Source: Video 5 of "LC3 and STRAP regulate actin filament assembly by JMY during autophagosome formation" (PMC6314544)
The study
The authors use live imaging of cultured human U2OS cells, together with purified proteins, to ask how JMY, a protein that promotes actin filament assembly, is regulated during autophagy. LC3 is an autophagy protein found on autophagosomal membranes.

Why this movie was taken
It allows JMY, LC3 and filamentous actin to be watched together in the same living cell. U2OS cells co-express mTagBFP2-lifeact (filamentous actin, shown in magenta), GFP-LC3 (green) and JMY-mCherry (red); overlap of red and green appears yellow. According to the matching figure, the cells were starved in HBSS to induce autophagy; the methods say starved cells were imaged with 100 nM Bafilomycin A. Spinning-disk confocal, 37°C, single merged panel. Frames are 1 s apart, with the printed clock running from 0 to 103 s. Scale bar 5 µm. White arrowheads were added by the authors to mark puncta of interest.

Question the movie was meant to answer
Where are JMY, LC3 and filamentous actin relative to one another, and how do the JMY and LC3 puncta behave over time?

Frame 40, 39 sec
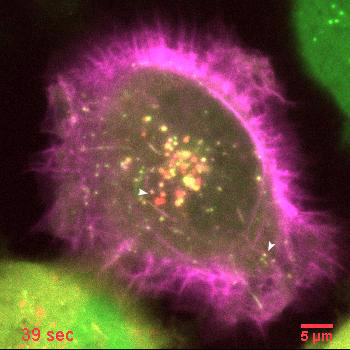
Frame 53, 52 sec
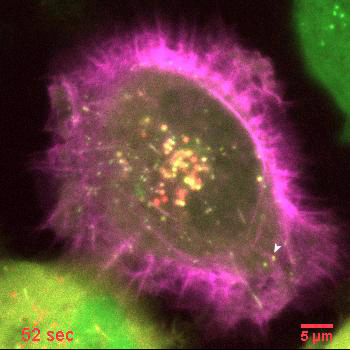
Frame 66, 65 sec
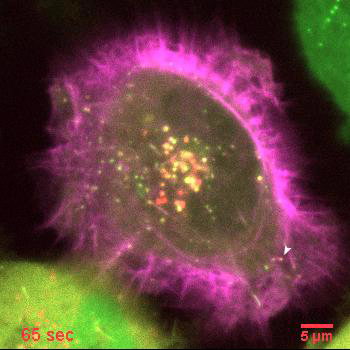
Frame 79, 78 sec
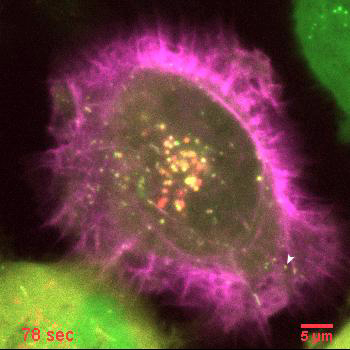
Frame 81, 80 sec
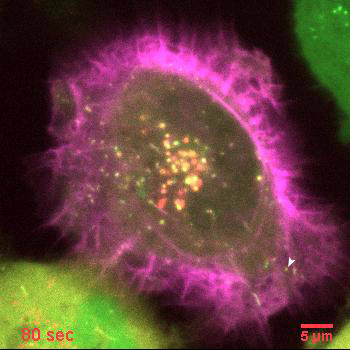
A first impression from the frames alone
A transient lifeact patch appears in a group of JMY-LC3 puncta as the group disperses. Frames: several small JMY-LC3 puncta sit close together. A lifeact-rich patch becomes clear among them at about 58 to 65 s, then becomes diffuse and is gone by about 73 s, while the puncta are spaced further apart. The authors did not mark it and my notes missed it. Known: JMY can nucleate filaments and can bind LC3. Inference: a local actin burst could push clustered compartments apart or be shed when they leave, the same pattern as the departures of single puncta. A cortical actin patch rising into the focal plane could look alike.

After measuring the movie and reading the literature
Actin patch in vesicle group mostly persists
In one group of autophagy vesicles in one cell, a patch of actin is present from the start of the movie, brightens only slightly at about one minute and fades slowly, so it looks like a sudden burst mainly because bright vesicles move off it.

The tests that would settle cause are missing: raw channels, a z-stack, and blocking Arp2/3 or JMY while actin is imaged. The evidence is one group of puncta in one cell.

The question was whether a burst of actin appears in a small JMY-LC3 group and pushes it apart. A magenta patch does stand out left of the central store at about frames 58-68. Because the movie is a compressed colour merge, I measured how much bright puncta leak into blue, using neighbouring cells with no visible lifeact (about 0.2 of green), and subtracted it.

A real enrichment remains: 11-20 grey levels through frames 1-76, against a 99th percentile of 9.6 nearby. But it is present at frame 1, highest at frames 29-44, and still there after 73 s. Between frames 58-63 and 70-76 LC3 on the spot falls about fourfold while lifeact falls by less than a third. The patch seems to appear mainly because bright puncta uncover it.

One measurement goes against that reading. Lifeact brightens by about a fifth near frame 61, which at the measured leak is matched by only 1.5-3% of 135 control positions, and by 42% if the leak were 0.5. A weak brightening shortly before a departure is therefore probably real.

The dispersal has two steps. The first punctum moves at frames 42-46, when lifeact is flat or falling. The second moves at about 0.22 µm/s over frames 62-70, widening the gap from about 1.5 to 3.3 µm while the lifeact spot stays put. It travels at about 90 degrees to the line from the patch, which argues against simple pushing, although puncta overlap at frames 59-64. Pushing is not supported; it is not excluded.

The most likely reading is a standing actin cloud or tail associated with these puncta. That JMY made it is inference, and cortical actin in the same plane remains possible. Elsewhere in the cell, groups of three or more puncta were enriched in 57% of 23 observations and single puncta in 39% of 442, so enrichment is not special to groups.

This fits the source paper, which reports that all motile JMY/LC3 vesicles were associated with actin comet tails. Figure 2D splits this cell into channels, and its box 3 lies beside and partly over the group but shows another punctum. Figures S2, S3 and S4 show no such group event. None of four other movies can test it. What is left as new is small: a stationary patch under one group, cause unknown.

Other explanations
1. An actin burst pushes the group apart: about 12%. For: the small frame-61 rise, in the top 1.5-3% of controls at leak 0.20-0.24, shortly before B leaves at frames 64-70. Against: A left at frames 42-46 while lifeact was flat or falling (19.0 to 16.7); B moves at about 90 degrees to the patch-to-B line, both for frames 62-70 and 65-70; the rise fails at leak factor 0.5. One burst and one departure show no cause.
2. Cortical or ventral actin in the focal plane, unrelated to the puncta: about 20%. For: the patch is stationary and close to the lifeact-rich left cytoplasm. Against: it coincides with the group and declines as the group thins. Only a z-stack would decide.
3. Leak or chroma compression alone: about 5%. For: lifeact and green co-vary, r = 0.89 over frames 36-76. Against: at frames 65-68 the compact lifeact maximum has no green excess (-0.3); measured leak is too small.
4. Focus drift: about 3%. The green sharpness proxy is fairly steady over frames 49-80, but an arrowhead contaminates it earlier.

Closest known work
Nearest: PMC6314544 (opened; source). Same cell and labels, actin tails on moving JMY-LC3 puncta. What is left: a stationary patch under one group of puncta, not described there, with no demonstrated cause.
PMC4532831 (opened, abstract-level passages only): LC3 recruits JMY to autophagosomes, where its WH2 domains promote actin nucleation. No group dispersal in what I read.
PMC11245118 (opened, passages): INF2 actin at ER contacts marks mitochondrial, endosomal and lysosomal fission and affects movement. Differs in nucleator, organelle and event.
PMC9274145 and PMC6697732 (not opened, search abstracts): endosome-bud actin; WHAMM actin on autolysosomes.

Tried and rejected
My first draft called the frame-61 rise inconsistent across leak factors; a like-for-like scan of six factors shows it is above most controls at 0.15-0.4 and fails only at 0.5, so I now treat it as probably real but weak. The earlier version at single-pixel controls was less favourable.
Raw B-G rises from about -2 to +10 at frames 63-69 but reflects LC3 loss.
The lower-right group carries the authors' arrowhead and is not the unmarked event.
Two other spots were traced: (144,180) is low apart from frame 17, where an arrowhead may contaminate it; (285,275) declines steadily from 23 to 10 with no burst.
Videos 6 and 7 have no actin channel; Video 3 has JMY and STRAP only.

